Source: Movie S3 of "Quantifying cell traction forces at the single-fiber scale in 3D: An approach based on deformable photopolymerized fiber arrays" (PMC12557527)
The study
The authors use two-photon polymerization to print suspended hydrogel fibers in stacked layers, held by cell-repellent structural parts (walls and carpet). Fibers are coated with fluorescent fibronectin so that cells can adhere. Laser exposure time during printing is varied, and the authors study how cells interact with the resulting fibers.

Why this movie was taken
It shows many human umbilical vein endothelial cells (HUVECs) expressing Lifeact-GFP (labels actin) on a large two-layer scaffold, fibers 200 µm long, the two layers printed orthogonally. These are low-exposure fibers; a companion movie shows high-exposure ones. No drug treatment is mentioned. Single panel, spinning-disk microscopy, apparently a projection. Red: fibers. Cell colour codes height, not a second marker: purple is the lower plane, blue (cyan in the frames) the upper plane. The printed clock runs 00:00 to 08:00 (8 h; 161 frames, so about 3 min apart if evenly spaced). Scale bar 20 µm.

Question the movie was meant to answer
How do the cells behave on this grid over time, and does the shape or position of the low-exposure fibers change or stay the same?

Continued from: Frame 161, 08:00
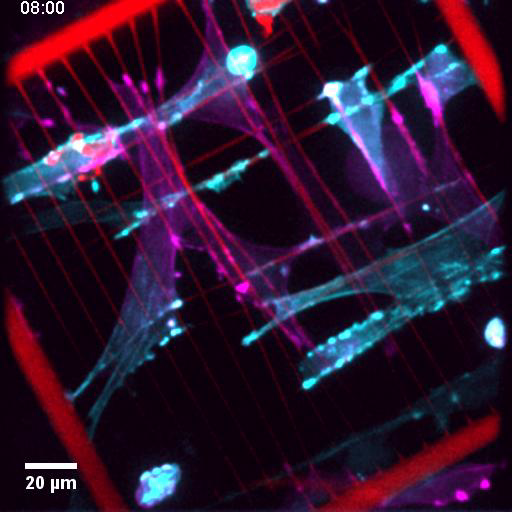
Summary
HUVECs here adhere only to fibronectin-coated fibers, so each cell needs fiber grip both to advance and to pull. Integrins probably link fibronectin to actin; polymerization extends protrusions along fibers and actomyosin contracts the cell between its anchors. Lifeact shows the actin, not the force, which is inferred from fiber bending.

Cells start partly spread on nearly straight fibers (00:00). By 00:51 they lengthen, bridge both layers and draw neighboring fibers together, and by 02:21 concave-edged sheets span the layers. A contracting column then pulls an upper-layer fiber about 15 µm into a sharp kink (02:48); when it detaches, more than half of that displacement recovers within 9 min, most of it in one 3-min step (03:06–03:15), and the fiber is nearly straight by 04:06. In other deformable fiber matrices, adhesion failure likewise lets stretched fibers recoil suddenly (PMC6414652). Cells repeatedly extend, link, lose anchors and retract: links part at 05:18, 05:39 and 07:09, while the broad neighbor reorganizes across layers (05:48–06:57). Thick lower-layer strands form, persist and partly reopen (04:27–08:00). The cells reach no steady arrangement; whether they form true junctions is unknown.

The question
The low-exposure fibers change both shape and position. Cells keep extending, retracting and regripping, following fibers of either layer and stretching across both. Visible fibers are nearly straight at 00:00, converge at 02:21, kink sharply at 02:48 and partly recoil by 03:15. A thick joined strand is evident at 04:51, is bowed by a cell at 06:27, and has loosened by 08:00, when other fibers are still curved or crowded. Many cell-free fibers stay straight, so deformation is local and follows cells. The companion high-exposure grid shows the contrast: between about 02:00 and 06:00, roughly 30% of visible, cell-free lower-layer fiber segments lie more than 2 µm off their starting lines here, against under 5% there, although cells cover that grid at least as densely; after 06:00 its fibers bend somewhat too (about 11%, against 25% here). The movie answers clearly that fibers move, and the comparison supports exposure as the reason, though it is one grid of each kind. It answers only partly how recoverable the bending is, since actin hides some fibers and no cell-free control is shown.

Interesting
1. Fibers drawn together can stay joined after a cell retracts, then reopen (04:27–08:00). They may adhere weakly through hydrogel or fibronectin, making the scaffold remember past pulling. I am moderately unsure, because cells often held the ends. Pressing bare and coated fibers together with a microneedle, or removing cells with detergent, would test this.

2. Actin forms rows of fairly regular beads along gripped fibers (04:51, 08:00), sometimes left as knots after retraction. They could be adhesion clusters or collapsing membrane. The pattern is clear, its meaning speculative. Paxillin and membrane markers, with myosin inhibition, could separate these.

3. The wall-side cell reaches a fluorescent clump, which was compact at 02:21, drawn inward by 04:51 and fragmented within the cell's outline by 06:27. Cells may dismantle or engulf fibronectin-coated material. Movement with the cell is likely; uptake is unproven. Confocal sections with a membrane marker, or a pH-sensitive fibronectin label, would test it.

